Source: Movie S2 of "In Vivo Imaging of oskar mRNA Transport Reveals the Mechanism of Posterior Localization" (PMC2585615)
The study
The authors film living Drosophila oocytes to ask how oskar mRNA comes to be localized at the posterior pole. They label the RNA either through the RNA-binding protein Staufen (Stau) fused to GFP, or directly with the MS2-GFP system, and compare particle behaviour in wild-type, mutant and drug-treated oocytes.

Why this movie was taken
It is part of the basic description of GFP-Stau particles, apparently in an untreated wild-type oocyte at about stage 9 (not stated in this caption). It is a magnified area of oocyte cytoplasm, one greyscale panel, imaged in a single focal plane by fast wide-field deconvolution microscopy. Small bright particles are GFP-Stau; the paper says large grey round structures in such movies are yolk vesicles. The oocyte posterior is to the right. Frames are stated to be 0.477 s apart; the caption gives 40 time points but the file has 60 frames, so timing per file frame is unsure. No clock is printed. Scale bar 5 µm.

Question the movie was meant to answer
How do individual GFP-Stau particles behave over time in the oocyte cytoplasm, and how does the behaviour of one particle compare with that of another?

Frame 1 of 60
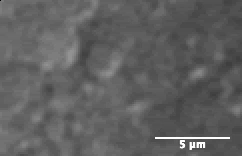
The oocyte cytoplasm here is carrying oskar mRNA, the determinant that specifies the abdomen and germ cells once it is concentrated at the posterior pole. Nurse cells make the RNA and pass it into the oocyte, where Staufen, a double-stranded-RNA-binding protein, joins it in ribonucleoprotein particles. GFP-Stau therefore reports the RNA indirectly. Genetics shows that posterior localization needs microtubules and kinesin-1, a plus-end motor, but that alone leaves open whether kinesin carries each particle, or whether streaming or diffusion delivers the RNA to a posterior anchor. Following single particles can separate these: motor transport should give straight, sustained runs, streaming should sweep neighbours and yolk along together, and diffusion should give short, random jitter.

At this moment the particles are dispersed as separate spots of unequal brightness, probably reflecting different RNA and Staufen content or focal depth. Some are compact, while others are drawn out to about 1 µm, which could mean particles side by side or movement during the exposure. A round body about 2 µm across, probably a yolk vesicle, is bright along its posterior-facing edge. The larger vesicle beside it is brighter on the same side, as are most yolk vesicles in the wider wild-type movie of this study, so the rim is probably optical shading of yolk and not GFP-Stau gathered on it. Yolk crowds the paths available to the particles. One frame cannot show which particles are moving, or which way.

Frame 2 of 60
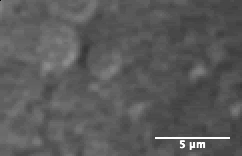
The particles are not all behaving alike: most hold their place over this interval, while one has probably moved. A small particle just beside the smaller yolk vesicle appears about 0.4 µm closer to the posterior, whereas the vesicle itself and the bright particles nearer the posterior stay put within about 0.2 µm. Streaming should have shifted the yolk and neighbouring particles too, so it explains this step poorly. If the frames are 0.477 s apart, the step is about 0.8 µm/s, within the range of microtubule motors. One step cannot exclude diffusion, or one particle leaving focus as another enters; a continued straight run would favour a motor.

The stationary particles may be held in the cytoplasm or waiting between runs. Two fainter ones have dimmed and blurred, probably by leaving the focal plane.

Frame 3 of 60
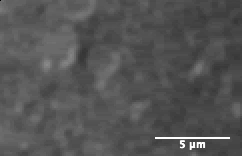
The particle beside the smaller yolk vesicle has probably taken a second step toward the posterior, about 0.45 µm, close in size and direction to the first. It now lies against the lower end of the vesicle's bright rim. Two matching steps strengthen the case for a motor carrying the particle along a microtubule, at roughly 0.9 µm/s if the frames are 0.477 s apart. Kinesin-1 can move this fast, but the movie does not show the motor or the track. Two steps also remain too few to exclude diffusion or a mistaken match between spots.

The neighbours again argue against bulk flow: both yolk vesicles, the compact spot beside the larger one and the bright particles nearer the posterior move no more than about 0.2 µm. Particles a few micrometres apart therefore seem to be in different states, one travelling and most waiting or held. Several fainter spots nearer the anterior appear or vanish, but I cannot link them into tracks.

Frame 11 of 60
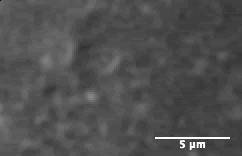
Single particles alternate between active and passive states, as expected if each engages a motor independently. The traveller under the smaller yolk vesicle went on about 1.1 µm toward the posterior by frame 6, held nearly still through frame 7, then was lost, probably leaving focus. The vesicle's bright rim remains after it passed, so that rim is not the particle.

A second particle, to its anterior, hardly advanced between frames 7 and 8, then covered about 0.7 µm toward the posterior by frame 10 and about 0.3 µm more by frame 11. A dimmer spot remains near its starting place in frame 10, so it may have left a neighbour behind. It became compact and bright, probably as it came into focus. At 0.477 s per frame, its moving phase averages roughly 0.7 µm/s, close to the first particle's speed.

Both yolk vesicles and the brightest particles nearer the posterior stay within about 0.4 µm, and their small shift is not posteriorward, weighing against streaming. Those particles dim in place, which suggests defocus more than transport. Two posteriorward runs fit motor transport, but do not identify the motor's direction: microtubules in the oocyte point toward the posterior only about 60% of the time [PMC5643094], and none is visible here.

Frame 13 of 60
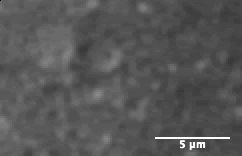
The second traveller is still moving toward the posterior, but more slowly: it covers only about 0.4 µm over these two intervals, roughly 0.45 µm/s at the stated timing, against 0.8 µm/s before. It stretches along its path in frame 12 and is compact again in frame 13, consistent with movement during the exposure. A motor could slow because yolk or other cytoplasm obstructs it, or part of the movement may be out of the focal plane.

Not every particle need take the same heading. A spot farther to one side probably shifts about 0.2 µm and then 0.5 µm, mostly across the anterior–posterior axis, while a faint one toward the posterior may travel about 0.9 µm obliquely posteriorward, brightening as it goes. If these matches are right, differently oriented microtubules could explain them, though no tracks are visible. The yolk vesicles and the brighter posterior particle stay within about 0.2 µm, so local flow remains a poor explanation.

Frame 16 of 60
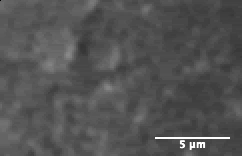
The second traveller is still being carried posteriorward, but on a more oblique path that brings it toward the lower edge of the smaller yolk vesicle. It covers about 0.8 µm in three intervals, roughly 0.6 µm/s at the stated timing, with most of the advance coming first. A curved or newly engaged microtubule could explain the changed heading, and crowding near yolk the slowing.

In frames 14 and 15 a dimmer lobe trails the leading spot, extending behind where the particle had been. The lobe hardly advances and then fades while the leader becomes compact. Motion during the exposure alone would not give this; probably the traveller is leaving a slower or stationary neighbour, so my earlier blur explanation for its stretching is less secure.

Both yolk vesicles and the brighter posterior particles keep their places within about 0.2–0.3 µm, so local flow remains unlikely. The faint oblique mover cannot be followed with confidence through frame 14.

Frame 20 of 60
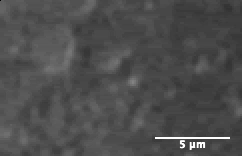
The second traveller has resumed a fast run past the smaller yolk vesicle, still heading mainly posteriorward. After advancing only about 0.2 µm by frame 17, it covers roughly 1.5 µm over the next three intervals on a nearly straight path, about 1 µm/s at the stated timing. Its successive steps since frame 8 add up to about 4 µm, and so long a directed path makes diffusion an unlikely explanation.

A slow step followed by a faster run fits a motor that stalls or detaches and then re-engages, or clears an obstacle. Since the particle speeds up while still beside the vesicle, proximity to yolk alone cannot explain its earlier slowing.

It looks drawn out in frames 18–19 and compact in frame 20, with a faint spot left behind; this may again be a slower neighbour. The larger vesicle and brighter posterior particles shift no more than about 0.3 µm, so the oocyte cytoplasm is not carrying everything along. The smaller vesicle's rim changes shape, perhaps by tilting or a focus shift.

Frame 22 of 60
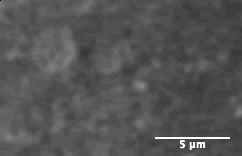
The second traveller is still being carried posteriorward and away from the smaller yolk vesicle, but it has slowed again. It takes two nearly equal steps of about 0.3 µm in the same oblique direction, roughly 0.6 µm/s at the stated timing, against about 1 µm/s before. Because the pace is lower but even and the heading holds, it probably stays on its track under greater drag, or moves partly out of the focal plane, rather than pausing fully. It is already past the vesicle, which again suggests that yolk alone does not set its speed.

A much fainter particle ahead of it probably makes two steps of 0.3–0.4 µm along a steeper oblique path, fading as it goes. If that match holds, two particles are travelling at once on differently angled routes. A spot lateral to the traveller blurs and then returns in place, as expected from defocus, while the bright posterior particles stay within about 0.2 µm.

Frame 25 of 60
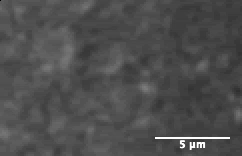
The second traveller has now nearly stopped. It holds its place between frames 22 and 23, then shifts by about 0.2 µm in each of the next two intervals, still obliquely posteriorward. Each shift is close to the drift seen in waiting particles, so the movement is probably a pause or slow creep and not another run. A motor that has detached, stalled or met an obstacle would explain this, and the frames cannot separate these. It pauses clear of both yolk vesicles, in cytoplasm with no visible barrier.

In frames 24 and 25 a dimmer lobe lies about 0.5 µm ahead of the bright spot. It could be another particle that the traveller has reached, or a fainter one separating from it.

The lateral spot stretches and then recovers within about 0.2 µm, and the brightest posterior particles hold their places. The traveller is thus temporarily like its waiting neighbours, which suggests that waiting particles may be between runs rather than a separate, permanently held class. The faint particle ahead is lost.

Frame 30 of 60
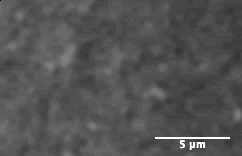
The second traveller is creeping posteriorward rather than fully pausing. It advances about 0.2 µm in each interval, with perhaps slightly more in the last, always on nearly the same heading. The total is roughly 0.8–1 µm, or about 0.4 µm/s at the stated timing. This revises my last note: single shifts looked like drift, but their shared direction suggests continued slow transport, perhaps by a motor under load or one that repeatedly detaches and re-engages.

The signal is compact in frame 26, trails a dim lobe in frames 27–29, and is bent and about 1 µm long in frame 30. Two closely spaced particles could produce this, and if the rear one fades while the front one brightens, some of the apparent advance is not true movement.

A spot appears ahead of the traveller from frame 27 and stays within about 0.3 µm. It is probably another particle, not the lateral spot jumping. Another, nearer the anterior, brightens almost in place, as expected from focusing. The yolk and posterior-most particle hold position, so flow does not explain the creep.

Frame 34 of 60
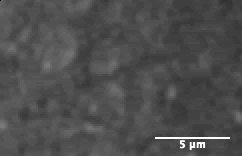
The second traveller is still being carried slowly, and it now seems to have separated from its neighbour. The bent signal becomes one compact spot in frame 31, only about 0.2 µm beyond its leading end. The spot then covers about 0.5–0.6 µm in three uneven steps, roughly 0.4 µm/s at the stated timing. A dimmer spot appears about 1 µm behind in frame 32, near where the rear of the bent signal lay, and fades by frame 34. It is probably the slower neighbour drifting in and out of focus, which favours two particles over one bent one.

The traveller's heading also turns from oblique to almost directly posteriorward, as if it were following a curved microtubule or had switched tracks.

Beneath the smaller yolk vesicle, another particle brightens and probably shifts about 0.4 µm, mainly across the axis, before blurring; this single step could be jitter or defocus. The posterior-most particle stays within about 0.2 µm, so neighbouring particles still behave independently.

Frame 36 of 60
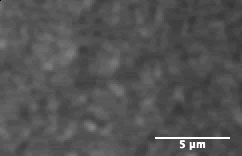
The second traveller is still being carried slowly posteriorward, and it is now probably leaving the focal plane. It makes two similar steps of about 0.2 µm, roughly 0.4 µm/s at the stated timing, so the slow phase continues with neither a fresh run nor a clear stop. A motor under load or repeatedly re-engaging remains possible. The particle is compact in frame 35 but faint and broader in frame 36, which makes its last position less certain.

The posterior-most particle also dims, yet stays within about 0.2 µm, so fading alone is no evidence of transport. Beneath the smaller yolk vesicle, the blurred particle sharpens again close to where it was; its earlier sideways shift was therefore more likely jitter or defocus than a run. Two spots between it and the traveller become distinct in frame 36, too briefly to track. The particle beside the larger vesicle holds its place, again weighing against local flow.

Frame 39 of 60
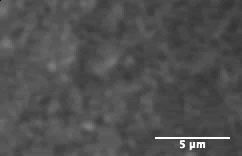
The second traveller can no longer be followed, so this interval shows mostly particles that are not being transported. At most a faint trace lies near its last position in frame 37, and nothing secure remains after that. It probably left the focal plane, so the movie cannot say whether it kept moving or stopped. If every earlier match was right, it advanced about 6.8 µm net from frame 8 to 36 along a path of about 7.7 µm, a net rate of roughly 0.5 µm/s at the stated timing with pauses included, well below its fastest run. So straight a path is what motor transport should give; diffusion would have folded back on itself.

The particle beneath the smaller yolk vesicle shifts only about 0.3 µm and fades. One of the two spots that appeared in frame 36 sharpens in frame 38, then blurs almost in place, as focus changes would produce. The particles beside the larger vesicle and farther to one side also stay within about 0.3 µm. They may be tethered or between runs. With no shared displacement, there is still no sign of streaming here.

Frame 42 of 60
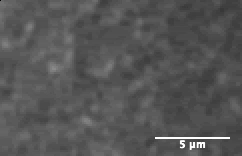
No particle makes a clear run over this interval. The visible GFP-Stau particles are mostly waiting or held, so even in cytoplasm that supports fast transport, any one particle may spend long stretches inactive. The bright particle beside the larger yolk vesicle stays within about 0.2 µm. The spot just posterior to the smaller vesicle fades and then returns in place, as a focus change would produce.

The bright particle farther to one side is a partial exception. It shifts in three small steps of the same general direction, mainly across the anterior–posterior axis, for a total of about 0.4 µm, or roughly 0.25 µm/s at the stated timing. It is also drawn out obliquely by frame 42. Confined jitter, a slow start on a differently oriented microtubule, or an unresolved neighbour could explain this; only continued movement would favour transport. Nearby particles do not share the shift, so streaming explains it poorly.

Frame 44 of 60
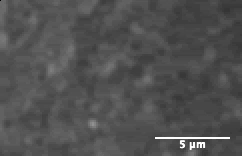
The particle lying farther to one side has turned back, so its earlier shifts look like confined jitter and not the start of a run. It moves about 0.2 µm and then 0.3 µm, now mainly posteriorward and slightly back across the axis. Its last five steps make a path of more than 1 µm, yet leave it only about 0.3 µm from where it was in frame 39, and it has stayed within about 0.4 µm of its mean position since frame 28. A particle tethered in the cytoplasm, or caged by yolk and other structures, would wander like this; a motor engaging only briefly cannot be excluded. A faint extension toward the posterior in frame 43 is gone in frame 44, when the particle is compact and bright, as expected if it has come into focus.

A dimmer neighbour about 1 µm away fades and returns in place, and the particle beside the larger yolk vesicle shifts under 0.2 µm, so there is no shared flow.

Posterior to the smaller vesicle, signal passes from the rear to the front of an elongated patch. That could be a 0.7–0.8 µm run or two particles changing focus.

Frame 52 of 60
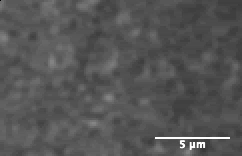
A third particle is probably being transported posteriorward, close to the smaller yolk vesicle. It is likely already moving in frames 46 and 47, when it appears as an oblique streak pointing along its later path, and it becomes compact by frame 48. It then covers about 1.1 µm by frame 52 on a nearly straight course, roughly 0.6 µm/s at the stated timing. If the streak is the same particle, the run totals about 2 µm in six intervals, or 0.7 µm/s, too straight for the jitter seen in its neighbours. It brightens as it goes, probably by coming into focus. The speed lies within the second traveller's range and again fits a motor, though no track is visible.

The laterally placed particle stretches posteriorward in frame 45 and dims to a faint elongated signal, sometimes with two lobes, until a compact spot reappears in frame 52 almost where the particle was in frame 44. A waiting particle beside a neighbour, both changing focus, explains this better than a run. Posterior to the smaller vesicle, the patch makes no further advance, so its apparent run was more likely a focus change.

The particle beside the larger vesicle drifts about 0.5 µm across the axis, while a spot on the far side of the smaller vesicle creeps the opposite way. These differing movements argue against shared flow.

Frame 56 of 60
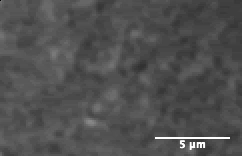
The third traveller, which I take to be the particle beyond the smaller yolk vesicle's lower edge, has probably stopped. After its run of 1–2 µm it stays within about 0.4 µm over four intervals while dimming and broadening, partly through defocus. As with the earlier travellers, a pause follows a run without any visible barrier, consistent with motor detachment or stalling.

The brighter, laterally placed particle stretches along the axis to about 1 µm in frame 53, then becomes compact by frame 54 near its original place. It shows no net posteriorward advance, so a neighbour briefly in focus or a short reversed excursion fits better than a run.

The particle beside the larger vesicle shifts about 0.5–0.6 µm more, mainly across the axis, in small uneven steps. Slow transport, jitter or movement with the yolk could explain this. Two spots lateral to the smaller vesicle stay within about 0.3 µm, so broad streaming remains unlikely.

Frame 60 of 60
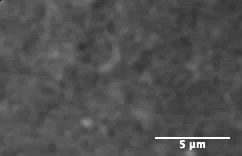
The movie ends with the visible GFP-Stau particles passive, with no new run. The brightest one, below the smaller yolk vesicle, moves only about 0.3 µm anteriorward by frame 58 and then holds its place. A dim spot is resolved about 1 µm to its posterior in frames 58–60, which favours a neighbour over a reversed excursion as the cause of its earlier stretching. The small particle just above it changes heading from step to step and fades, more like confined jitter than transport. The third traveller's blurred signal stays within about 0.4 µm, and the vesicle rim holds its place, so there is still no shared flow.

Across the movie, particles behave individually: most wait, while a few run posteriorward at up to about 1 µm/s at the stated timing, slowing and pausing on the way. This fits intermittent motor transport, probably kinesin-1 on microtubules, although neither is visible. So few tracks cannot measure directional bias; the wider study pooled many tracks and found a weak posterior excess among movements in all directions.

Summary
Oocytes concentrate oskar mRNA at the posterior pole, where it specifies the abdomen and germ cells. GFP-Stau reports the RNA's particles indirectly. In this region most particles wait or jitter, while a few travel posteriorward; other work found about 12% of oskar particles mobile, with 65% of tracks toward the posterior [PMC5643094]. At the stated 0.477 s per frame, the first traveller passed the smaller yolk vesicle, paused and was lost by about 3 s (frame 8). The second could be followed from about 3 to 17 s (frames 8–36), advancing about 6.8 µm net if every match is right. It ran at up to 1 µm/s at 8–9 s (frames 17–20), nearly stopped at 10–11 s (frames 22–25), then crept on at about 0.4–0.5 µm/s. A third ran at least 1 µm, probably 2 µm, at 22–24 s (frames 46–52) and stopped. The last frames showed no new run. Yolk and neighbouring particles did not share these movements, so streaming explains them poorly. Intermittent motor transport, probably by kinesin-1 on microtubules, fits best, though neither is visible.

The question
The movie answers this well for a few particles. Individual particles switch between runs, slow movement and pauses, and neighbours do so independently. The second traveller's path is nearly straight (net distance 0.88 of path length), while the bright particle farther to one side makes about 2.7 µm of small steps in frames 28–44 yet ends about 0.3 µm from its start. The same contrast, long straight tracks beside confined loops, is drawn by the authors on their wild-type oocyte, and only confined or short irregular tracks are drawn after colchicine (Movie S6), which supports dependence on microtubules. The caption's 40 time points do not match the file's 60 frames, but no frame is repeated or visibly interpolated, so the stated interval probably holds per frame; if the file spanned only 40 intervals, speeds would be about 1.5 times higher. A single focal plane cuts tracks short and can mimic movement. Too few tracks are secure to measure directional bias.

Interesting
1. The second traveller slowed without a visible barrier and crept along a nearly steady heading (frames 20–36). It could carry changing numbers of active motors, meet drag, or repeatedly re-engage. I am moderately sure of the slowing, but not of its cause. Faster volumetric imaging with labelled microtubules, and kinesin mutants with altered speed, could separate these.

2. A dimmer spot twice trailed that traveller and was left behind (frames 14–16 and 27–34). Particles may merely pass, or RNA complexes may join and split. I favour separate neighbours, with low to moderate confidence. Photoconverting single particles, or labelling oskar RNA and Staufen in two colours, would test for exchange.

3. The smaller yolk vesicle keeps a bright posterior-facing rim (clear in frames 1, 13, 42 and 60). Most yolk vesicles in the wider wild-type movie (Movie S1) are also brightest on their posterior side, so directional optical shading is likelier than Staufen at one vesicle's surface; I am fairly confident. It matters because a spot crossing such a rim is easily mistaken for a particle docking on yolk. Oocytes lacking GFP, imaged the same way, would settle it.

